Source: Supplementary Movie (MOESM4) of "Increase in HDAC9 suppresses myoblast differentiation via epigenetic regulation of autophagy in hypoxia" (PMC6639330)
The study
The authors grow mouse C2C12 myoblasts (a muscle precursor cell line) in normal oxygen (21% O2) or severe hypoxia (1% O2), and test how oxygen affects their growth and their differentiation into multinucleated muscle tubes (myotubes), and by what mechanism.

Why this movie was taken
The text never cites it; it probably belongs with the basic check of the cells after myogenic induction, in which confluent cells are switched to a low-serum medium (2% horse serum). The oxygen condition and day of differentiation are not given; normal oxygen is likely but not certain. It is a single-panel transmitted-light view, with no fluorescent marker or stain mentioned, and no printed labels, clock or scale bar. The file has 203 frames, about 181 of them distinct; the frame interval and total duration are not stated.

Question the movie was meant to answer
What do the cells in this culture look like, and does anything in the field move or change shape during the recording?

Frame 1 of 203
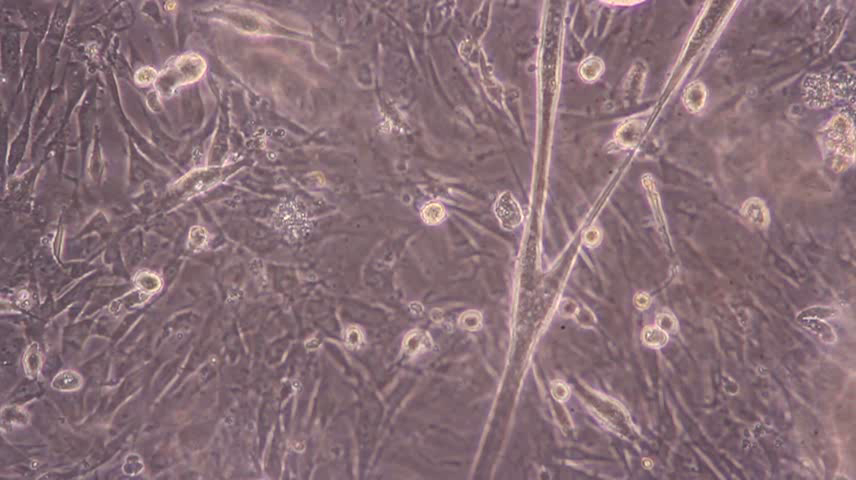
This culture is building skeletal muscle. C2C12 myoblasts, once confluent and deprived of serum growth factors, are known to leave the cell cycle, switch on the myogenic programme (MyoD, then myogenin), line up and fuse their membranes into multinucleated myotubes. Mature myotubes then assemble actin and myosin into sarcomeres, and with working calcium release some twitch spontaneously. The study asks how oxygen affects this path; this recording can show how far the cells have come and whether any of them move.

Differentiation is well under way but uneven. One long, thick tube crosses the whole field and forks into two arms, a shape that suggests fusion between tubes or with elongated myocytes, although the fusion itself was not filmed and individual nuclei cannot be resolved. Its bright phase edges show that it stands thicker than the flat layer beneath. Around it, thin spindle cells lie in locally parallel bundles, probably unfused myoblasts and early myocytes, with a few broader, spindle-shaped cells that may be short young myotubes. Scattered round, refractile cells and granular clusters are probably detaching or dying cells, common after serum withdrawal, though a round cell could also be dividing. A single frame cannot show whether anything contracts.

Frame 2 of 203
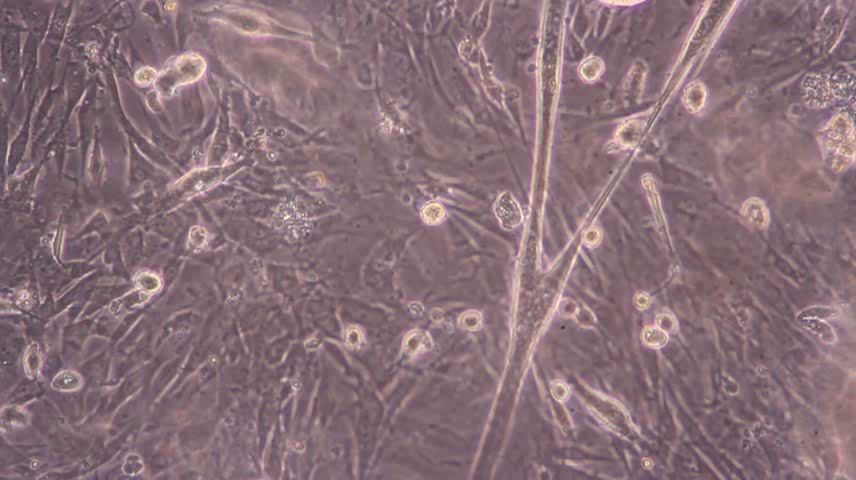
The muscle tube did not visibly shorten, bend or shift over this single step: its fork, both arms and the round cells touching its sides keep the same positions and outlines, and the spindle cells around it are equally still. So the tube was either relaxed or not contracting at a detectable level between these two frames.

That says little about whether it can contract. Cultured myotubes that twitch typically rest between calcium-triggered contractions, and if this was filmed at video rate, one step would cover only a small part of a twitch. The frame interval is unknown, and some frames in the file are repeats, so this pair may add no new time at all. Stillness here therefore cannot separate a tube without working sarcomeres from one that is simply between beats.

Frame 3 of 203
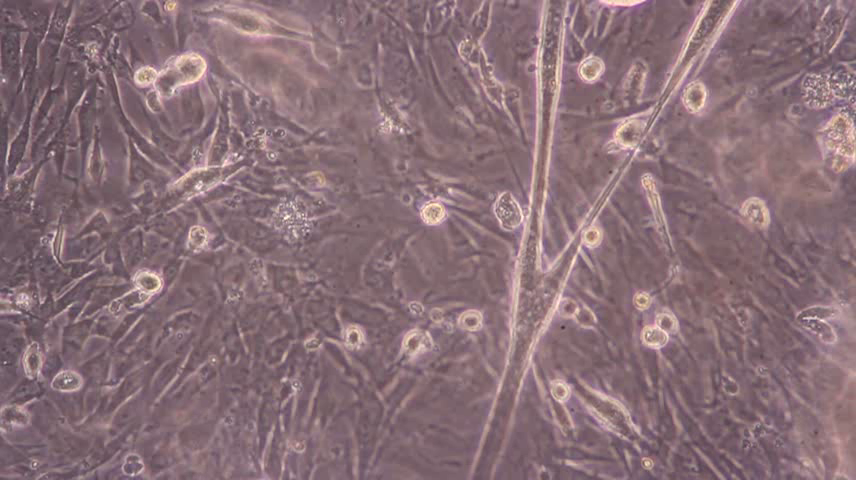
A loosely held round body, probably a detaching or dying cell or a fragment, makes the first conspicuous movement. It lies beside the blunt, bright-edged end of an elongated cell that enters the field at the left edge. A frame ago it sat above a small granular patch; now it has dropped over that patch, so the two read as one cluster. The granules beneath and the blunt end hold their places, so only the upper body has moved.

Two causes are possible. The elongated cell could have twitched and tugged it, but its margin shows no shortening. The medium could have shifted and carried whatever is weakly attached. The second has some support: the oval cell nearby and the granular cell against the forked tube, far across the field, each shift slightly the same way in this step, while the spread spindle cells do not. Repetition in step with other loose cells would favour the medium; repetition with shortening of the neighbour would favour contraction.

The large forked tube is still at rest.

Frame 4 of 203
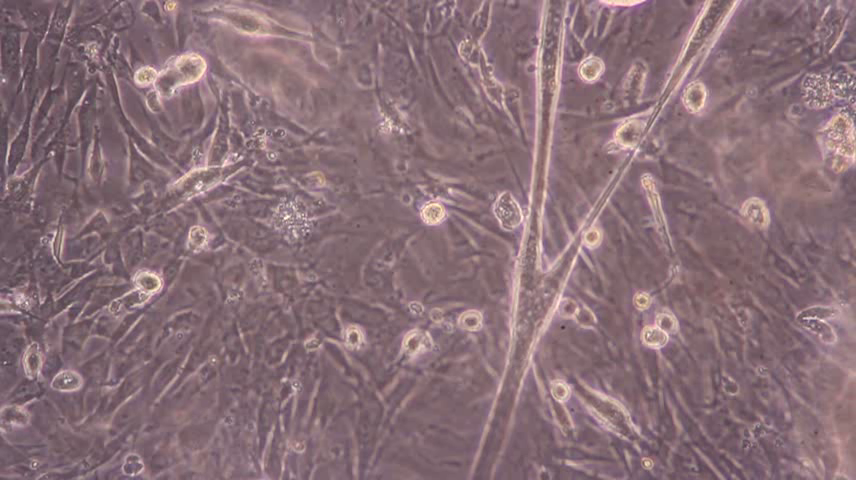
The forked tube begins to contract. In this one step its right arm shifts toward the fork and the thick part at and below the fork shifts up toward the arms, while the left arm bows slightly outward. The whole movement is only a few per cent of an arm's width, so it is easy to miss, but it is directed inward from both sides and the spindle cells beneath barely move. That is the pattern of a muscle syncytium shortening between attached ends: calcium is probably released from its internal stores, myosin pulls on actin, and the regions near the fork are drawn together. It also suggests that at least some contractile apparatus is already assembled.

The loose body beside the blunt-ended cell at the left edge moves again, back toward that cell and slightly up, uncovering a bright granule that had stayed in place beneath it. The blunt cell's lower margin and thin process do not move, so the body is better read as swinging over the cell layer than as cargo pulled by a twitch. The tube's contraction and this swing are not shown to be connected.

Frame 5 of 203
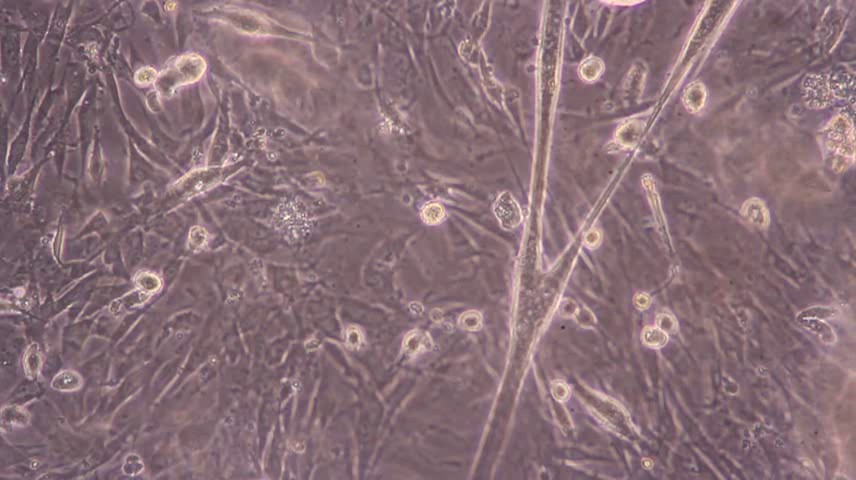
The forked tube reaches the peak of its contraction, about two frames after it began. The right arm and the part below the fork have been drawn toward each other, and the right arm is displaced by about 6% of the width of an arm. Both arms and the fork move together within about a frame, as expected if excitation spreads quickly through one connected syncytium, although mechanical pulling between joined tubes could look similar. The surrounding spindle cells do not share the movement, so it is the tube's own.

At the left edge the loose round body has swung back up beside the blunt-ended cell, again above the granules, though closer to the cell than at the start. Its reversal shows that it is held or confined near the spot. It does not show that the neighbouring cell twitches, because that cell's margin and process remain fixed. The body also moves on a different course from the tube, so contraction of the tube is not an obvious cause; movement of the medium is the simpler explanation.

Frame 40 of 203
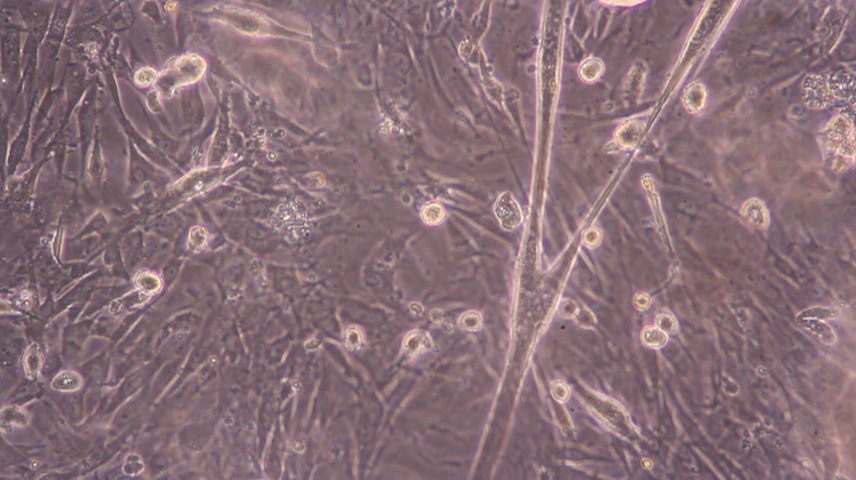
The forked tube is now twitching repeatedly. It relaxed over about six frames after its first contraction, then contracted again from about frames 17 and 31, and is at rest at frame 40. Each twitch has the same asymmetric course: two frames to the peak, a brief hold, slower relaxation, then several frames of rest. Fast shortening and slower recoil are what calcium release followed by calcium re-uptake would give. A round cell stuck to the right arm is carried with it each time. Others report that a few C2C12 myotubes contract without stimulation once formed (PMC3534077); no stimulation is described here, so firing is probably spontaneous.

The round body at the left edge has a separate rhythm, swinging about every four frames. Loose cells across the field, including the nearby oval cell and the granular cell beside the tube, swing in step with it, while spread cells stay fixed. A shared rhythm among weakly attached objects points to rocking of the medium, not to twitching of the blunt-ended cell, whose outline does not change.

The spindle bundles show no migration or fusion.

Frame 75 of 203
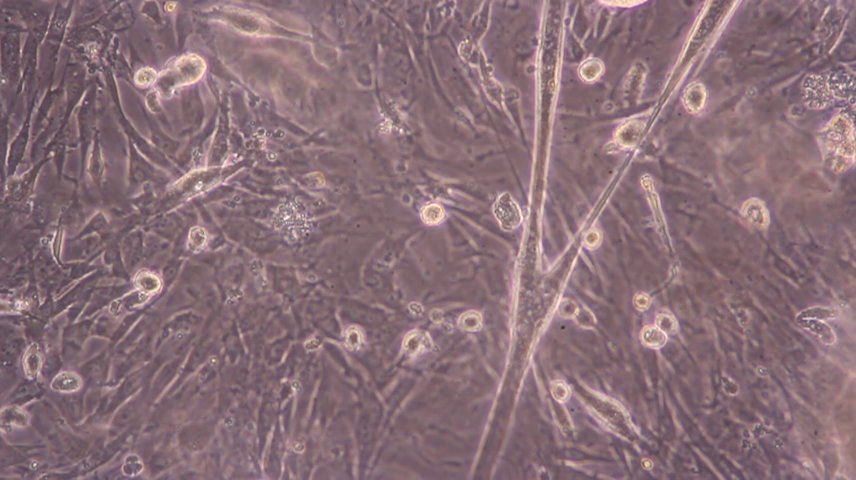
The forked tube keeps beating steadily: three more twitches begin at about frames 44, 59 and 72, close to one every 13 to 15 frames and of nearly constant size. Such regularity suggests a pacemaker-like cycle of membrane firing and calcium release, with enough recovery between beats to reload the stores. External pacing is not mentioned, but the movie alone cannot exclude it.

At frame 75 the tube is in its contracted position. Nothing anywhere has moved since about frame 73, not even the loose bodies that normally swing without pause, so these frames probably repeat one image; a sustained contraction cannot be inferred.

Before that, the round body at the left edge kept swinging about every four frames in step with other loose cells, while the blunt-ended cell beside it held its outline. This remains best explained by movement of the medium.

The spindle cells keep their places and shapes. Myoblasts usually crawl far more slowly than muscle twitches, so this stretch probably lasted minutes at most, too short to judge fusion or growth.

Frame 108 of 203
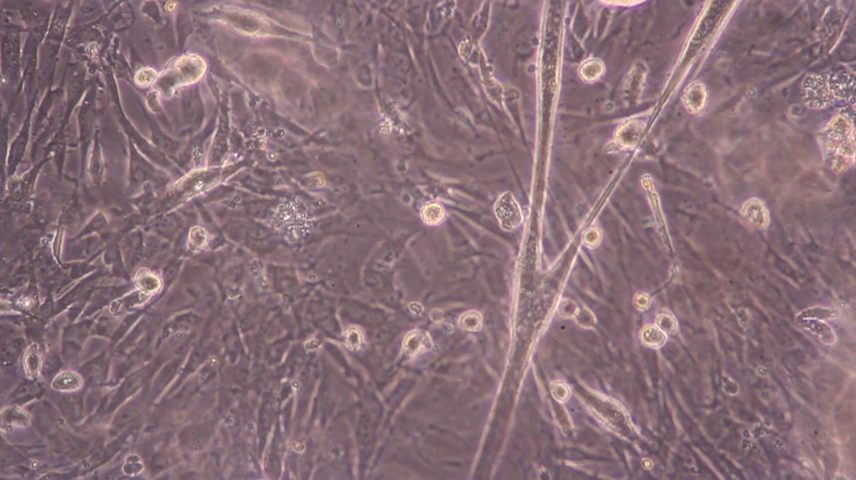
The forked tube is at rest at frame 108, after a stretch in which most of the record carries no information. The image stays frozen with the tube contracted until frame 97. At frame 98 the tube is suddenly part-way through relaxing and the loose cells have jumped, so real time was lost and the tube did not hold one long contraction. It completes that relaxation within about two or three frames, which shows that beating continued across the gap, and has since rested near its earlier resting position.

The round body at the left edge again swings about every four frames, now a little farther out and passing lower over the fixed granules. Seen in different positions and focal planes, it makes the blunt-ended cell's end look sloped or flat, but the cell's own bright lower margin and tip have not moved. There is therefore no evidence here that this cell contracts. The body's swings still match those of other loose cells, as expected if moving medium carries them.

The spindle cells show no fusion, detachment or migration.

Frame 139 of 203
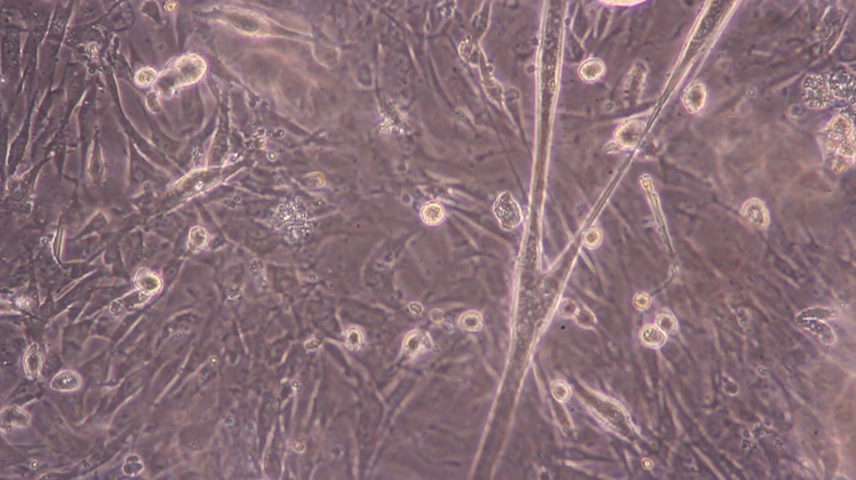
The forked tube has twitched three more times, from about frames 109, 122 and 136, and at frame 139 it is starting to relax. The interval is still about 13 to 14 frames and the size of the twitch is unchanged, so the tube shows no fatigue or drift in rate over this stretch. The region around the fork shortens by roughly 2% along its length, while the stem farther away barely moves. Firm attachment at its ends probably keeps the contraction nearly isometric. The round cells attached to the right arm and just beside the stem are tugged and returned with each beat, showing that the tube exerts force on its neighbours.

At the left edge, the round body swings outward below the fixed granules and returns beside the blunt-ended cell within about four frames. Its swings have become somewhat larger, and so have those of the oval cell and of loose cells elsewhere, in the same rhythm. A common increase fits stronger movement of the medium and gives no support to twitching of the blunt-ended cell.

The spindle cells stay in place, with no new fusion.

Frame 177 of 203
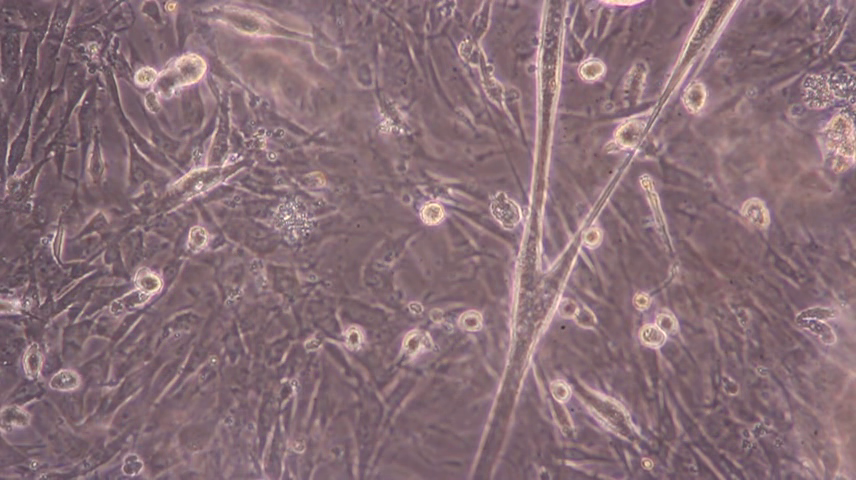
The forked tube keeps its beat through a strong mechanical disturbance. From about frame 149 to 175 the loose cells swing several times farther than before, all in step, and the whole field slips briefly around frame 169 and returns; the dish or its medium was probably knocked or rocked. The spread cells and the tube stay attached. The tube twitches at about frames 150 and 163 with its usual size and spacing, and at frame 177 the next contraction is just beginning. Its rate is therefore not set by the movement of the medium: an internal cycle of excitation and calcium release is more likely.

The round body at the left edge swings widest in this period, at times far out from the blunt-ended cell and out of focus, at times over its end. At frame 177 it overlies that end and makes it look thick and blunt. The cell's lower margin is unchanged and its tip is back in view a frame earlier, so this is an overlap of two objects and not a cell bulging as it shortens.

No fusion or detachment is visible.

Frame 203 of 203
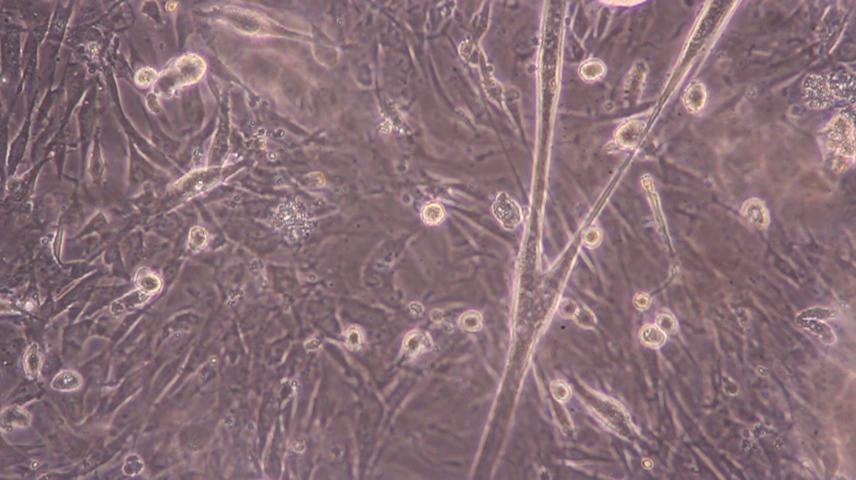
The forked tube ends the recording still beating. It contracted from about frames 178 and 191, with the same size as the first twitches, and is at rest at frame 203, close to when another beat would be due. Over the readable record there are 13 contractions with visible onsets, one every 13.7 frames on average, plus one seen only as it relaxed. Such stable timing and size point to a tube with working contractile filaments and calcium handling, firing at its own regular rate. Both arms and the fork always act together, and the spindle cells around them do not twitch, so contractility is confined to the large tube among the cells visible here.

The round body at the left edge has quietened along with the other loose cells, now that the disturbance has passed, and makes only small swings beside the fixed granules. With the body moved off it, the blunt-ended cell's end looks as it did before. The apparent change of shape at frame 177 came from the body lying over it; twitching of that cell is not supported.

No fusion, division or migration is visible from start to finish.

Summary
C2C12 myoblasts deprived of serum are known to leave the cell cycle, align and fuse into myotubes, which then build sarcomeres and may twitch when calcium is released. This culture is partway along: a thick forked tube lies among bundled spindle cells, probably unfused, and rounded, probably dying or detaching cells.

The forked tube beats. It contracts about every 13.7 frames (13 visible onsets, from frame 4 to frame 191), reaching its peak in about two frames and relaxing over about six. The right arm and the region below the fork draw together by roughly 2% of the length between them; the stem farther away barely moves. Size and interval stay nearly constant. The spindle cells do not twitch.

A second, faster movement is passive. Loose round cells across the field, most obviously a body at the left edge, swing together about every four frames, most widely in frames 149–175, while spread cells stay attached. This is probably rocking medium. Frames 74–97 are frozen, with time lost before frame 98.

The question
The movie answers this well. It shows a mixed differentiating culture with a long, branched tube (frame 1), and the tube changes shape rhythmically: compare frames 3 and 5, 107 and 110, or 176 and 179. The movement is small, about 6% of an arm's width, which is why it is easily missed. It also shows that the eye-catching movement at the left edge is not contraction, because distant loose cells share its rhythm and the neighbouring cell's margin stays fixed. It does not give a beat rate per second, an oxygen effect or a stage, since frame interval, oxygen condition and day are not stated. Calcium and sarcomeres are inferred, not imaged.

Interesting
1. The tube twitches regularly although conventionally cultured C2C12 myotubes hardly contract robustly on their own (PMC4650824); a few are reported to do so by day 5 (PMC3534077). Confidence is high for contraction, moderate for spontaneous firing, because pacing is not mentioned but not excluded. Calcium imaging with timed frames, then nifedipine or tetrodotoxin, would show what drives the rhythm.

2. The beat did not change when the medium was strongly disturbed (frames 149–175). This suggests an internal rhythm insensitive to that mechanical input. Confidence is moderate, with only two full beats in that period. Controlled rocking or flow during calcium imaging would test it.

3. Both arms and the fork contract within about half a frame of each other. This fits one electrically connected syncytium, but two joined tubes pulling on each other could look similar. Confidence in shared cytoplasm is moderate. Dye injected into one arm, or fast calcium imaging across the fork, would decide, and hours-long imaging with nuclear markers would show how the fork arose.

